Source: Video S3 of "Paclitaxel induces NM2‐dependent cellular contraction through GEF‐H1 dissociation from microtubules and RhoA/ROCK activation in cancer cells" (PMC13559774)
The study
The authors ask how drugs that act on microtubules, including the chemotherapy drug paclitaxel (a microtubule stabiliser), affect the actomyosin machinery of cultured cancer cells. One focus is GEF-H1, an activator of RhoA that can bind microtubules.

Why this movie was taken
It is the paclitaxel condition of a live-imaging set that also includes vehicle (DMSO), vinblastine and tubacin. A human U2OS osteosarcoma cell expresses mCherry-α-tubulin, wild type (magenta, microtubules) and GFP-GEF-H1 (green); overlap looks white. The cells had been plated on fibronectin and were filmed by TIRF microscopy, which shows only about the lowest 100 nm next to the coverslip. Paclitaxel (100 nM) was added at time 0; the paper shows a frame from just before treatment, but which movie frame is time 0 is not marked. Single merged panel. Methods give one image every 30 s, so 151 frames would be about 75 min, although the legend mentions two hours of imaging. No clock or scale bar is printed.

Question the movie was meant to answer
Does paclitaxel change where GEF-H1 is relative to microtubules, and if so, how quickly?

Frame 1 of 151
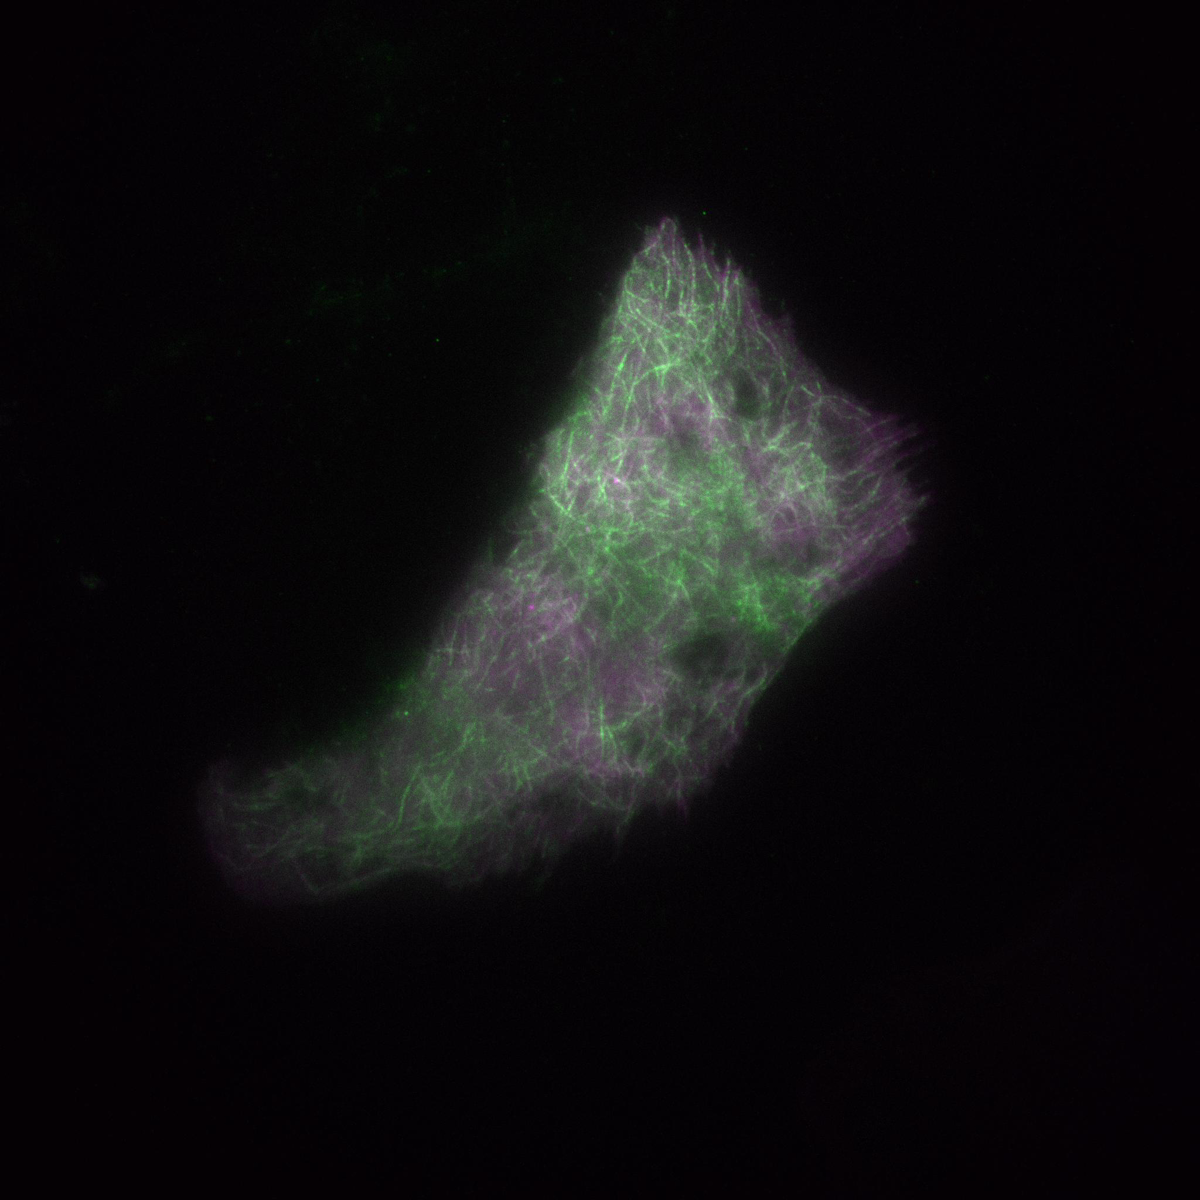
The microtubules of this osteosarcoma cell are holding much of the GEF-H1 visible near its base. GFP-GEF-H1 traces filaments that coincide with mCherry-tubulin through the narrow end, the cell body and the elongated tail, so it decorates the lattice along its length rather than only at growing tips. From other work, microtubule-bound GEF-H1 is kept largely inactive; once released, it can load RhoA with GTP, and RhoA then drives myosin II contraction through ROCK. The lattice therefore acts as a reservoir linking microtubule state to contractility.

The decoration is uneven. Microtubules fanning into the broad lateral edge carry tubulin signal but little GEF-H1, perhaps because these are younger, more dynamic segments, though expression ratio and display scaling also affect this balance. A hazy GEF-H1 signal between filaments in the cell centre probably includes unbound protein, plus filaments too crowded or too deep to resolve.

Paclitaxel binds β-tubulin on the inside of the microtubule and stabilises the polymer. The test is whether GEF-H1 stays on, or leaves, microtubules that themselves persist. This frame looks like a bound starting state, probably before or just around drug addition, but time 0 is unmarked. GEF-H1 location alone does not report RhoA activity.

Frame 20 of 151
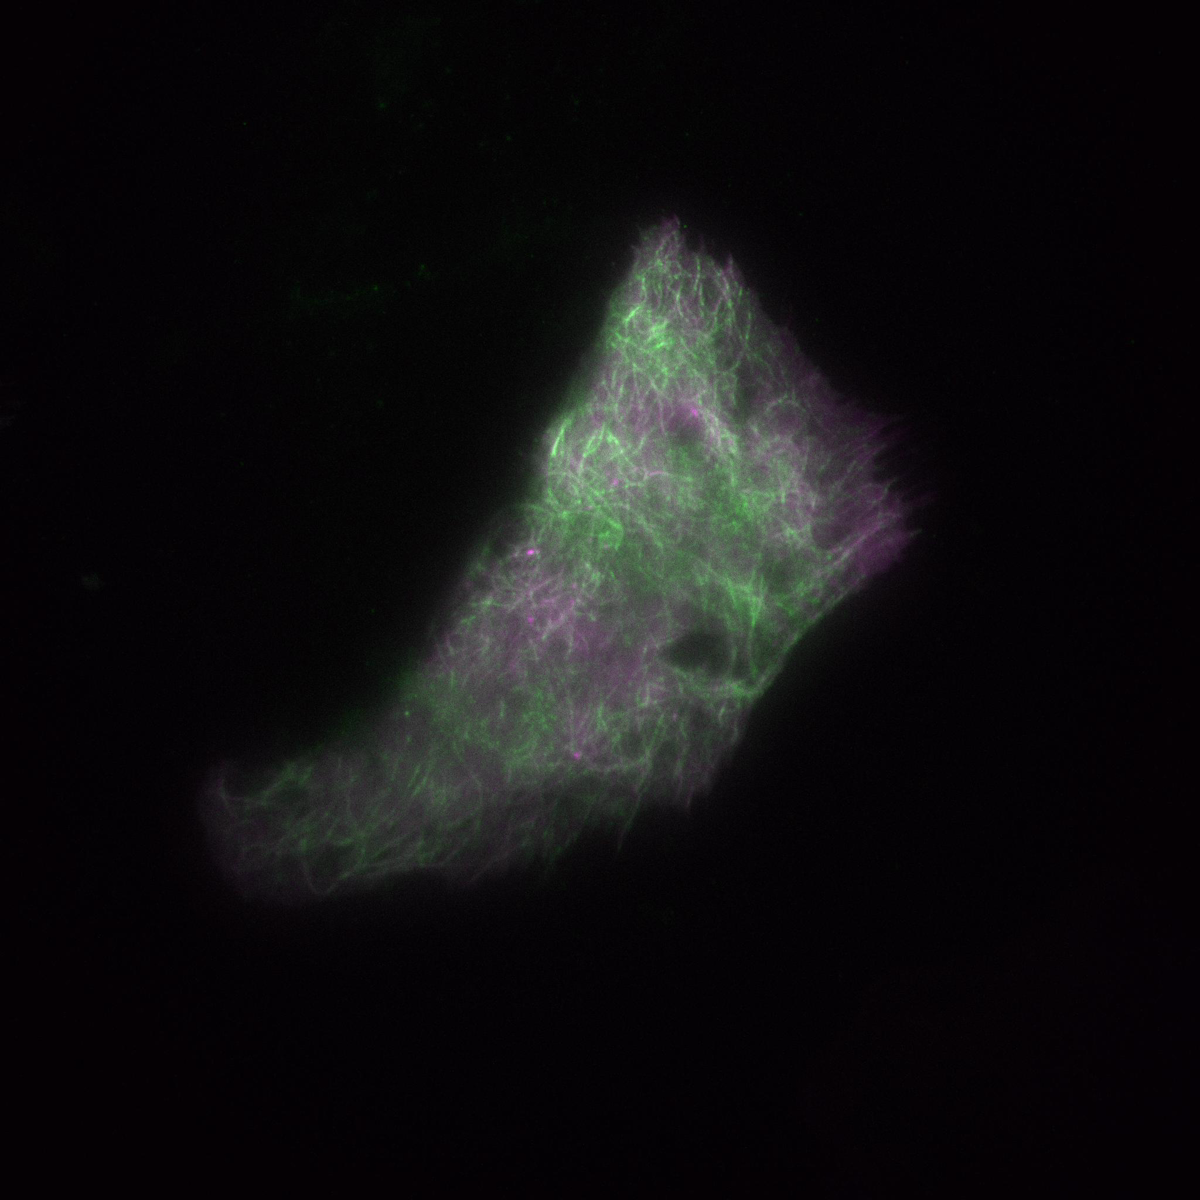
GEF-H1 sits mainly on microtubules through the first 9.5 minutes, but the basal cortex already recruits it in brief patches. A hazy patch brightens the tail base at frame 17 and is gone 30 seconds later; a larger one spreads beside and below the dark void at frame 19 and has largely faded now. Tubulin does not rise with them, so membrane recruitment is more likely than the base moving closer to the glass. In other work on U2OS cells, a local rise in active Rho recruits GEF-H1 to the membrane [PMC7710677]; weak spontaneous pulses of that kind would look like this, though Rho is not measured.

Between patches GEF-H1 still traces filaments in the narrow end, body and tail. Every third frame is sharper in both labels, so the softer filaments here are focus rather than unbinding: compared at equal focus, GEF-H1 contrast along tubulin has fallen little.

The array itself is remodelling. GEF-H1-coated microtubules gather into a curved bundle along the margin below the narrow end, strengthening over several minutes before shortening and dimming. Motors or actomyosin flow probably push and buckle them. The broad lateral edge remains tubulin-rich and GEF-H1-poor, and the area of basal contact is unchanged.

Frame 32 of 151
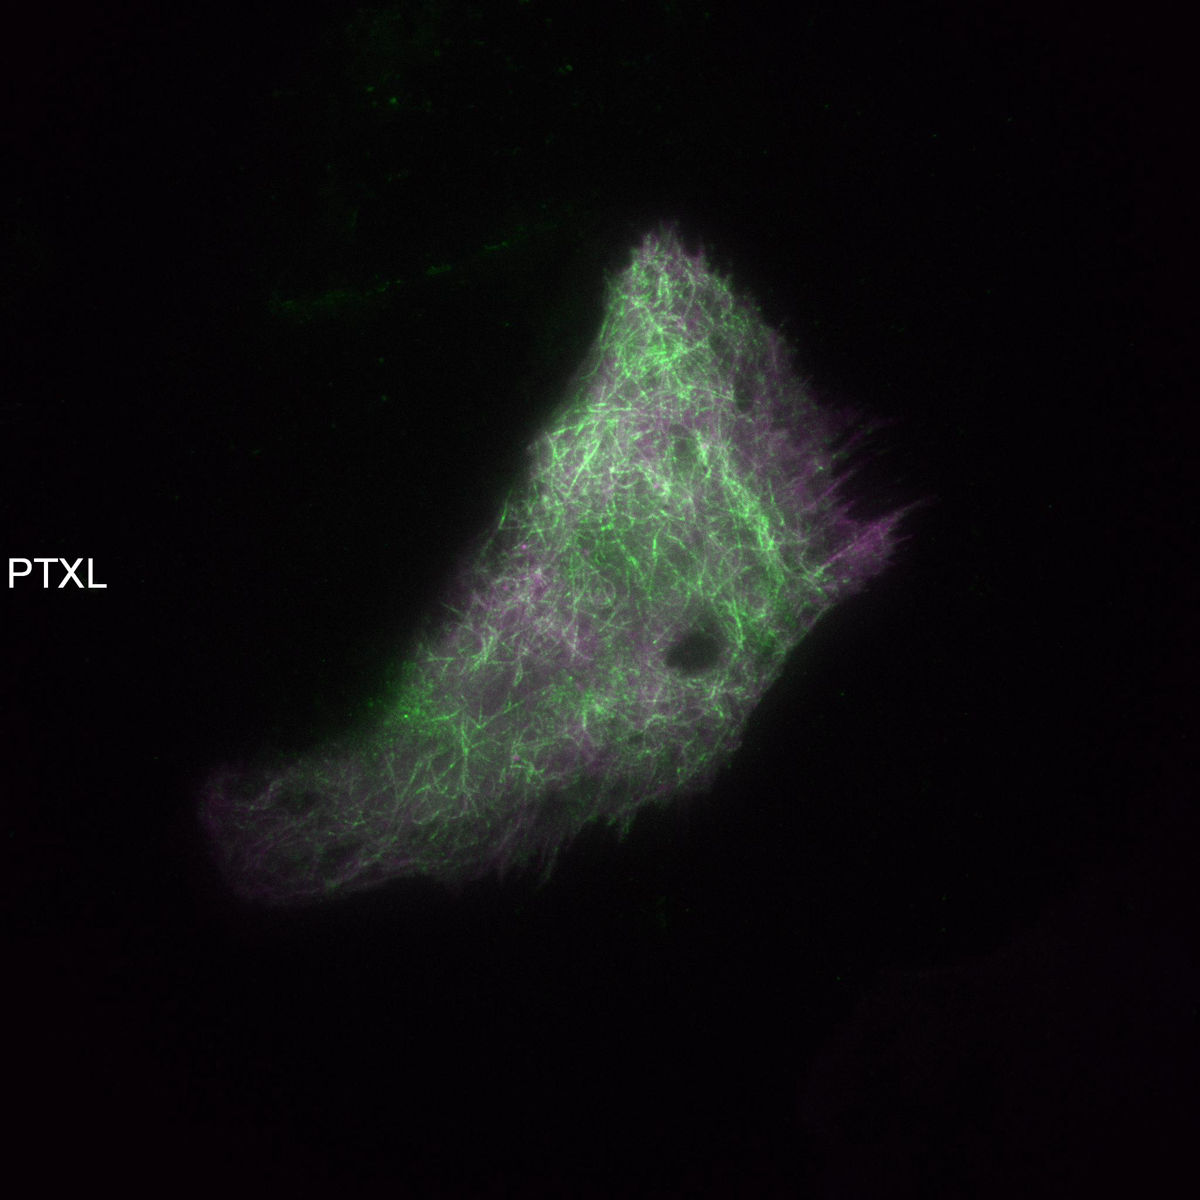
Paclitaxel has probably just reached this cell: the PTXL label first appears at frame 30, and between frames 30 and 31 the microtubule array changes far more than in any other 30-second step, about as much as over seven minutes beforehand. Filming probably paused while the drug was added, so times since the drug counted from recorded frames are minimum values.

The cortex was pulsing weakly before this. The tail base filled with grainy GEF-H1 at frame 21, a small patch lit below the void at 28 and another in the narrow end at 29, each gone by the next frame. Whatever paclitaxel does, it acts on cortex that was already excitable.

GEF-H1 still coats a dense network of individual microtubules in the narrow end, centre and tail, so there is no abrupt release; a weak patch remains at the tail base. The crisp decoration is not new binding, because every third frame before the drug was equally sharp.

The broad lateral edge has drawn in between tubulin-rich, GEF-H1-poor spikes, and basal contact has shrunk by a few per cent. This could be early contraction or ordinary edge retraction, but a lifting edge leaving the TIRF layer would look similar.

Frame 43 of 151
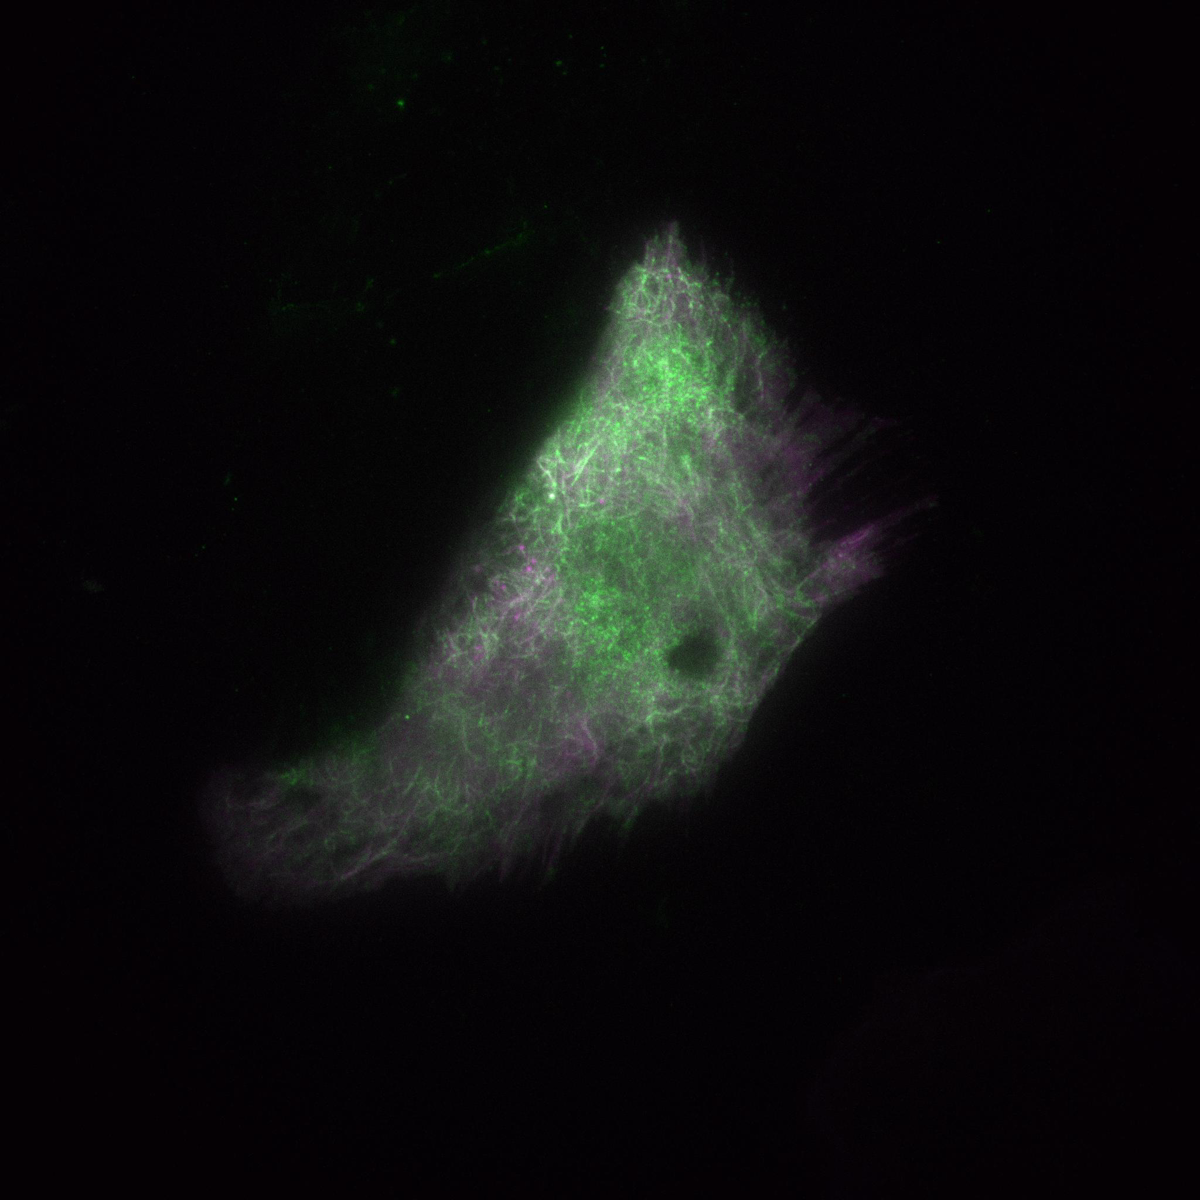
GEF-H1 is shifting from microtubules to short-lived patches near the basal membrane, starting within about three recorded minutes of paclitaxel. Grainy, non-filamentous GEF-H1 appears beside the dark void at frame 36 and in the centre at 37. At 39 it fills the tail base and cortex below the void, at 40 a large patch flares above the void, and at 41 the tail base and void side fill together. By now the narrow end and centre are filled and the tail base has emptied.

The microtubules persist as a dense array, so this is not release by depolymerisation. Away from patches, GEF-H1 contrast along tubulin drops by roughly an eighth within these minutes, whereas it stays constant in the vehicle cell of the same set: a modest net loss from lattice that remains. In other work, taxanes expand the lattice and displace GEF-H1 from intact microtubules [PMC13751295].

Patches of this kind were present before the drug but were fewer and smaller, and the vehicle cell shows none, so paclitaxel probably amplifies an existing behaviour. More free GEF-H1 turns weak Rho pulses into strong ones in U2OS cells [PMC7710677]; Rho is not measured here. Basal contact has shrunk by about 7% from the start, mainly as the sheet between the lateral spikes withdraws.

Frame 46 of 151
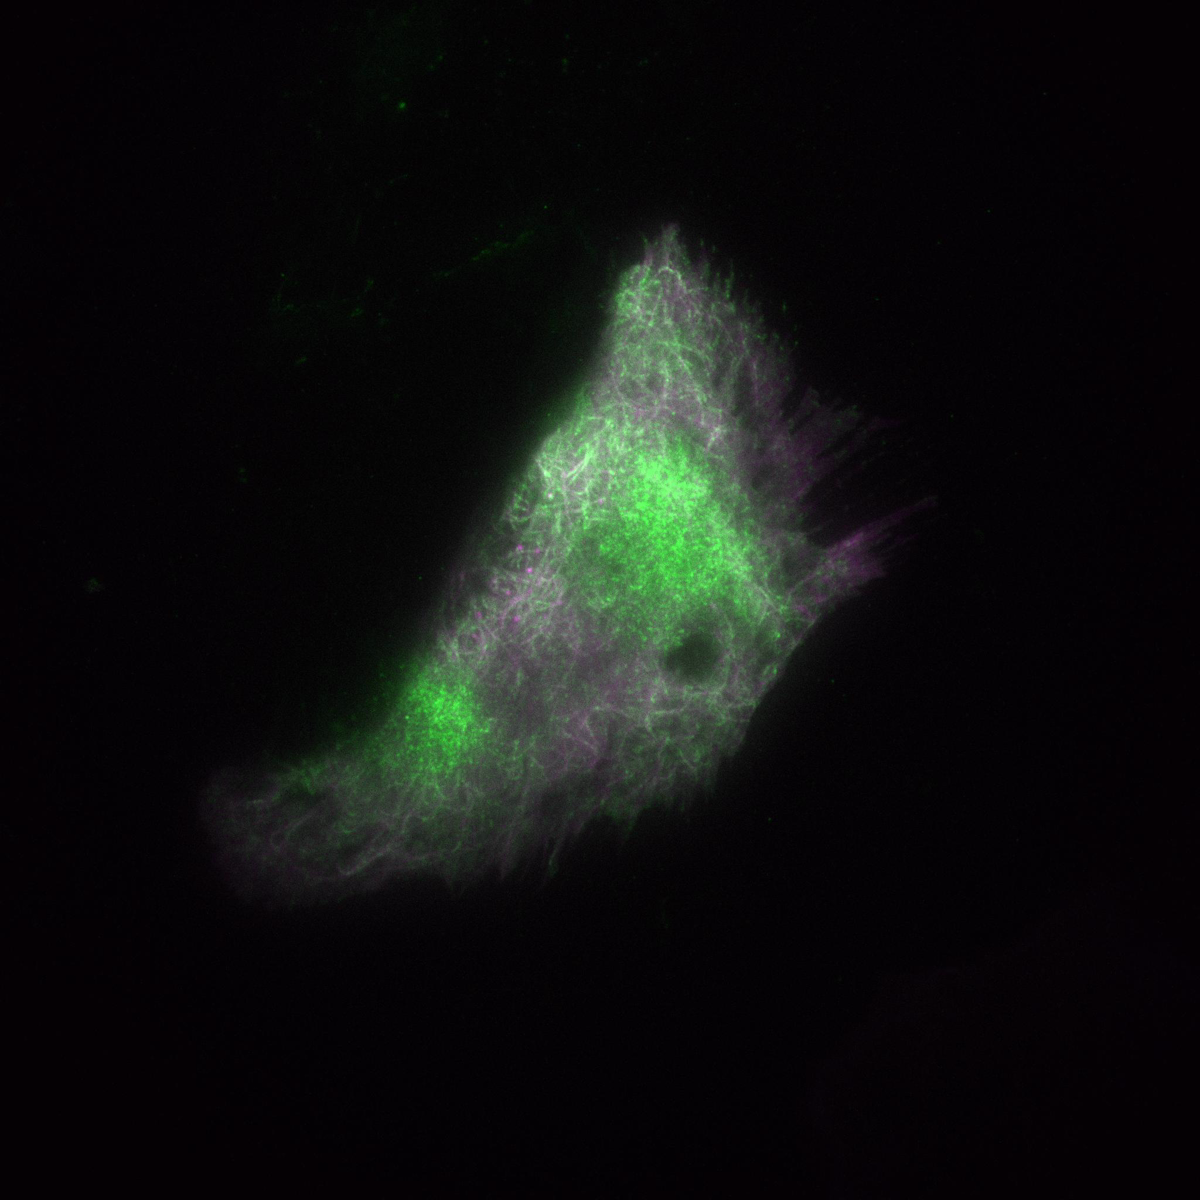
GEF-H1 now surges onto the base of the cell in large, repeated pulses, about eight recorded minutes after paclitaxel. The tail base fills with grainy GEF-H1, empties within 30 seconds and fills again 30 seconds later. A much larger patch then spreads above the dark void, where filaments had been resolvable one frame earlier. At one image per 30 seconds, the true rhythm may be faster than it looks.

Tubulin shows no matching rise in the patches, so local membrane approach is an unlikely cause. The probable mechanism is an excitable loop: active Rho recruits GEF-H1, which activates more Rho until delayed inhibition, through myosin, ends the pulse. That loop is known from U2OS cells [PMC7710677] and is not measured here.

Between pulses GEF-H1 again traces filaments at these sites, and it still coats others outside the patches. Release is therefore partial, and GEF-H1 probably exchanges among lattice, cytosol and membrane. These are the most extensive pulses so far, which fits a growing free pool, but the outline has not visibly contracted over these 90 seconds.

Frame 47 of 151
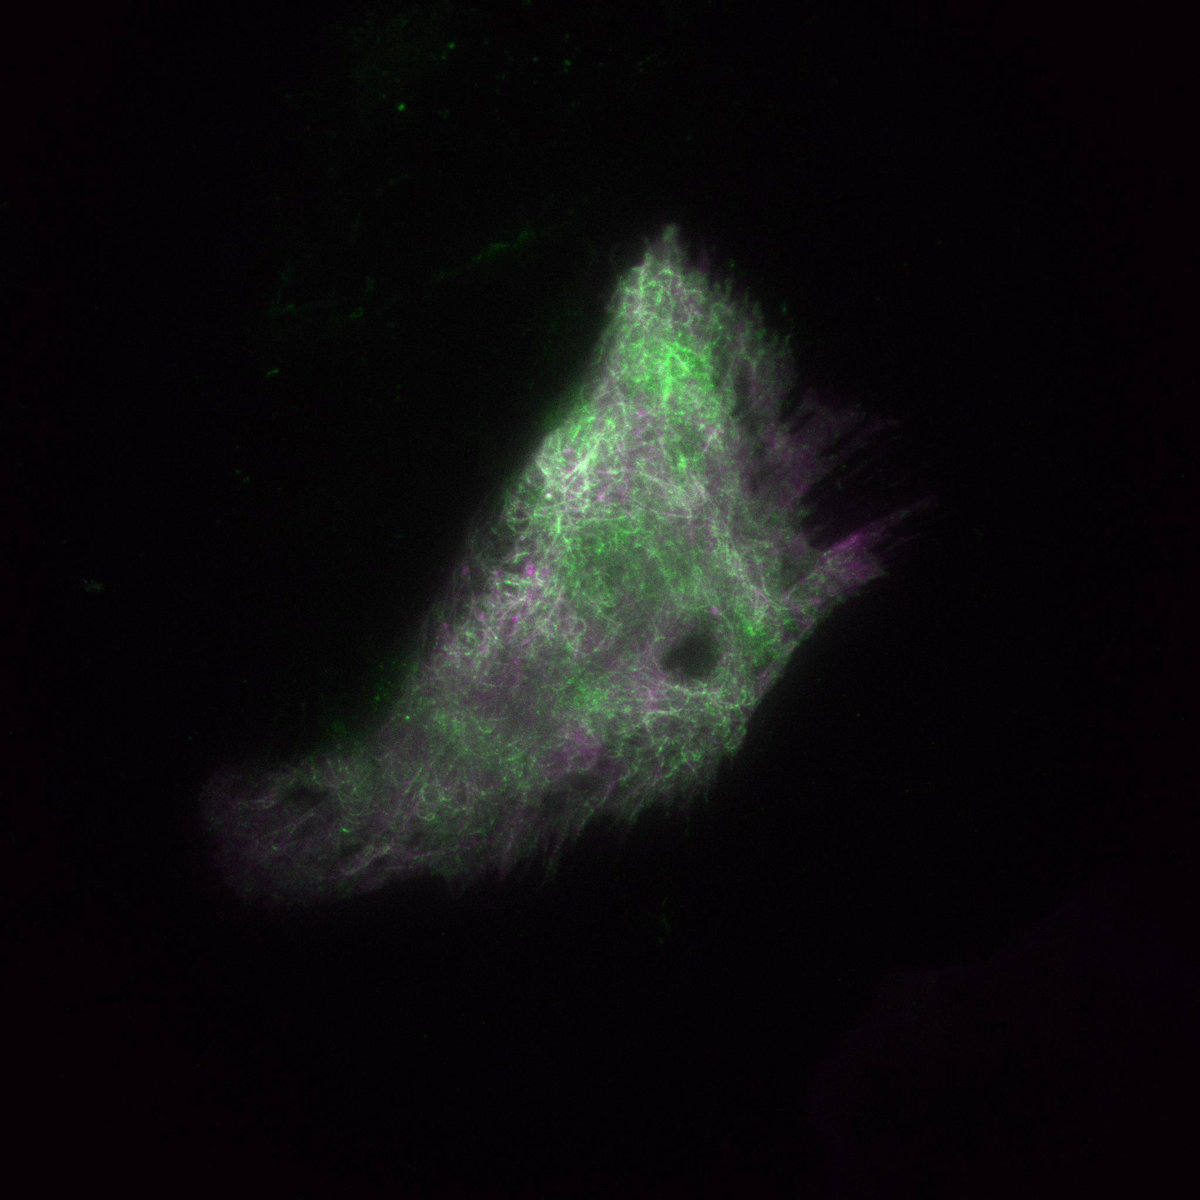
Both large GEF-H1 pulses have ended within one 30-second interval, so GEF-H1's hold on the basal membrane is brief. The grainy patches at the tail base and above the dark void are gone, leaving only a weak haze, and individual microtubules are resolvable there again, many of them carrying GEF-H1. The microtubules were therefore still in place beneath the pulses, and bleaching cannot explain so fast and local a loss.

GEF-H1 meanwhile brightens in the narrow end, next to where the large patch was. This could be a wave spreading into neighbouring cortex that is no longer inhibited, or an independent pulse; at this frame rate the two look alike. Part of this new signal is filamentous, so it mixes lattice and probable membrane binding.

GEF-H1 on filaments also looks crisper below the void. Some may have rebound to the lattice, but tubulin is sharper too, so focus probably contributes. The outline remains essentially unchanged, so these pulses have not yet produced visible whole-cell contraction.

